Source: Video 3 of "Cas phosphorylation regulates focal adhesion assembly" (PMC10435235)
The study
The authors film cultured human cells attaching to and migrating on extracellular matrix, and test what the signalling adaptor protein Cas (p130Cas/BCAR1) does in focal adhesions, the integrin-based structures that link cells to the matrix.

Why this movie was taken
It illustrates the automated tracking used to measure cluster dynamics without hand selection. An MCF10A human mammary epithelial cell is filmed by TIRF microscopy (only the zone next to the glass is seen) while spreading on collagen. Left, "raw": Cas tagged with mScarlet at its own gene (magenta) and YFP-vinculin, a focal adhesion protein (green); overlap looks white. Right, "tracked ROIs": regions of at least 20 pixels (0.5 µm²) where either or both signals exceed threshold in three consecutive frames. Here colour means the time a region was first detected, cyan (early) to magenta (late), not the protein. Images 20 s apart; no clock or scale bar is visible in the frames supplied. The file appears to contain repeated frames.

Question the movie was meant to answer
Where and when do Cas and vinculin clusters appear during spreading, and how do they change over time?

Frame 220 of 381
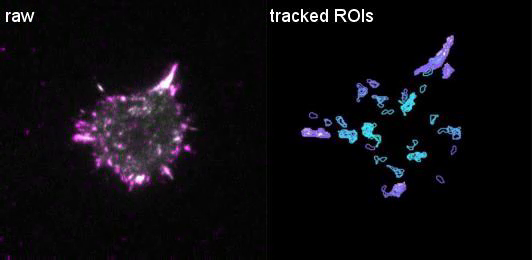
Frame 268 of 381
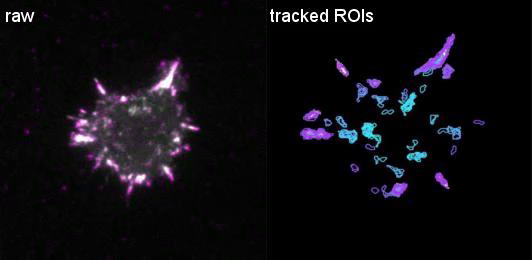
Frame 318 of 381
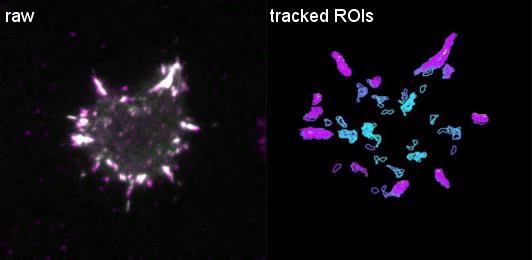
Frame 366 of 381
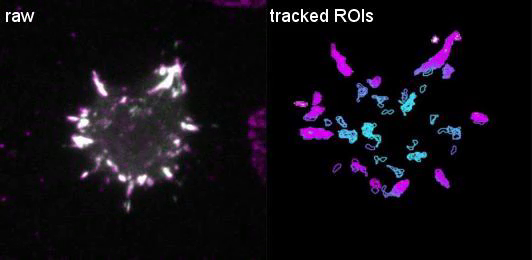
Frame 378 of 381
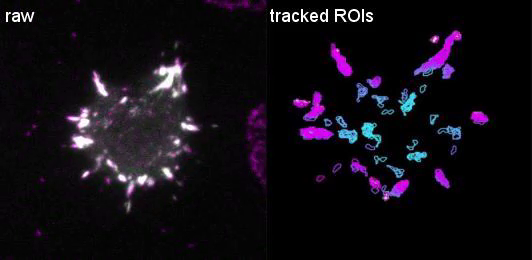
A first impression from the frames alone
A few Cas clusters persist without visibly gaining vinculin. Seen: a Cas-tinted punctum just off the lower edge recurs in about the same place from 291 to 366, roughly 6 min at the notes' frame rate. Another outside the upper flank is clear from 318 to 345, then dims. Neither turns pale as the neighbouring rim contacts do. This is well beyond the roughly 1.7 min median lead reported for bright sites. Inference: Cas clustering may start an adhesion without committing it, with vinculin joining only where actin pulls. Such small contacts would be under-sampled by a tracker that requires size and persistence, so the measured Cas-to-vinculin order may describe successful clusters only. Alternatives are material on the glass under thin membrane, or vinculin below detection.

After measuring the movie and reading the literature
Some Cas spots stay low in vinculin
In one spreading cell, two small edge spots of the adaptor protein Cas lasted about six minutes with little vinculin, but one of them was slowly becoming richer in vinculin, and of 46 spots that stayed vinculin-poor for five minutes 19 ended vinculin-rich while 14 never did.

Two limits come first. This movie has no integrin, membrane, actin or force signal, so neither the identity of the spots nor the idea that vinculin joins only where actin pulls can be tested. All fate counts come from one cell.

Cas normally appears at a spreading edge before vinculin. The question is whether some Cas spots never get that far. Both named spots are real: they appear gradually and stay put for about 5.8 minutes. Magenta debris on bare glass yields apparent green of roughly 0.2-0.3 of its red, so that is the floor. The upper spot moves from a green/red ratio of 0.39 to 0.64 as Cas falls and green holds, so it does contain vinculin. The lower spot stays at 0.38-0.53, and the green added as Cas rose is no more than bleed-through. The claim therefore fails for 1 of 2 and is not excluded for 1 of 2. A third, fainter spot looks Cas-only but cannot be told from debris.

Does a long low phase mean failure? Of 46 spots with a five-minute low-vinculin phase, 19 ended at a ratio of at least 0.7, 13 were intermediate and 14 never exceeded 0.6. Thirteen of those 14 disappeared and the other is the debris-like spot. With a three-minute phase, 50 of 91 were lost while low. This goes against a simple delay and partly favours the first reader: not every Cas cluster is seen to gain vinculin. But loss can be a broken track as clusters move, and early vinculin is dim, so 14 is an upper bound. Ratios form a broad range, not an obvious separate class. Similar tracks occur in Videos 1 and 7 and are nearly absent in Videos 8 and 2; scaling differs.

Comparison with the typical lag is misleading: the paper plots single-site lags up to about 400 s in a spreading cell. The paper also states that its limits exclude the smallest nascent adhesions, and the rescaled tracking mask covers neither spot. Under-sampling is therefore supported but already disclosed. Normalising each trace to 0-1 would give any region a vinculin half-time (inference).

The nearest known behaviour is the non-maturing nascent adhesion, living 6-7 minutes with slow vinculin gain. What remains new is only Cas prominence in such contacts. Slow or non-maturing contacts are the likeliest reading; a distinct stalled Cas state is possible but unproven. Raw two-channel data with an integrin marker, followed longer, would decide.

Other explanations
1. A distinct stalled Cas state that never commits. For: lower spot flat for about 6 min; 14/46 tracks never rise. Against: ratios are continuous (late tracks 0.38, 0.76, 1.01 at 5th, 50th, 95th percentile); 13 of the 14 disappear rather than persist to the end; the 14th looks like debris. About 20%.
2. Debris on the glass. For: one particle lasts 87 images; 2 tracks outside the cell region pass the same 5-min test. Against, for the two named spots: gradual rise at the edge, ratio change of the upper. About 10% for these; about 60% for the third spot.
3. Compression and display scale hide vinculin. Null slopes 0.2-0.3 and jumps of red 62 to 111 to 63 over frames 314-322 limit every 'no vinculin' claim. Contributor, about 5% as sole cause.
4. Vinculin joins only where actin pulls: untestable here.

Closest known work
Nearest: PMC8009661 (Han 2021, opened in passages): non-maturing nascent adhesions live about 6-7 min and gain vinculin about fivefold more slowly than maturing ones. Same: small low-vinculin contacts of similar life. Differs: talin, vinculin and paxillin rather than Cas. Left as new: only that Cas is prominent in such contacts while vinculin is low, in one cell.
PMC10435235 (source, opened in passages): Cas before vinculin, wide lags, size cut-off stated; no fate classes found.
PMC8791637 (Case 2022, opened in passages): Cas condensates promote integrin clustering; mentions small adhesions with paxillin and kindlin but no talin or vinculin.
PMC5092051 (opened in passages): SOCS6/Cul5 restrains Cas-driven turnover.
PMC3901934 (abstract only): Cas binds vinculin.

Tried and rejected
Ring-background photometry made the lower spot look clearly vinculin-positive, because it ignored the cell-edge gradient; replaced by a plane-corrected fit. Half-rise lags of the two spots (-23 and 1 s) go against 'Cas first', but I do not interpret them: the green rise of the lower one is no larger than bleed-through. First mask overlay lacked scaling; at 0.70 scale the mask fits large adhesions approximately and covers neither named spot. First census failed with a script error. The fate script's 'convert' label mislabelled the lower spot, so end ratios were counted instead. My earlier view that low spots are mainly just late was weakened by that census.

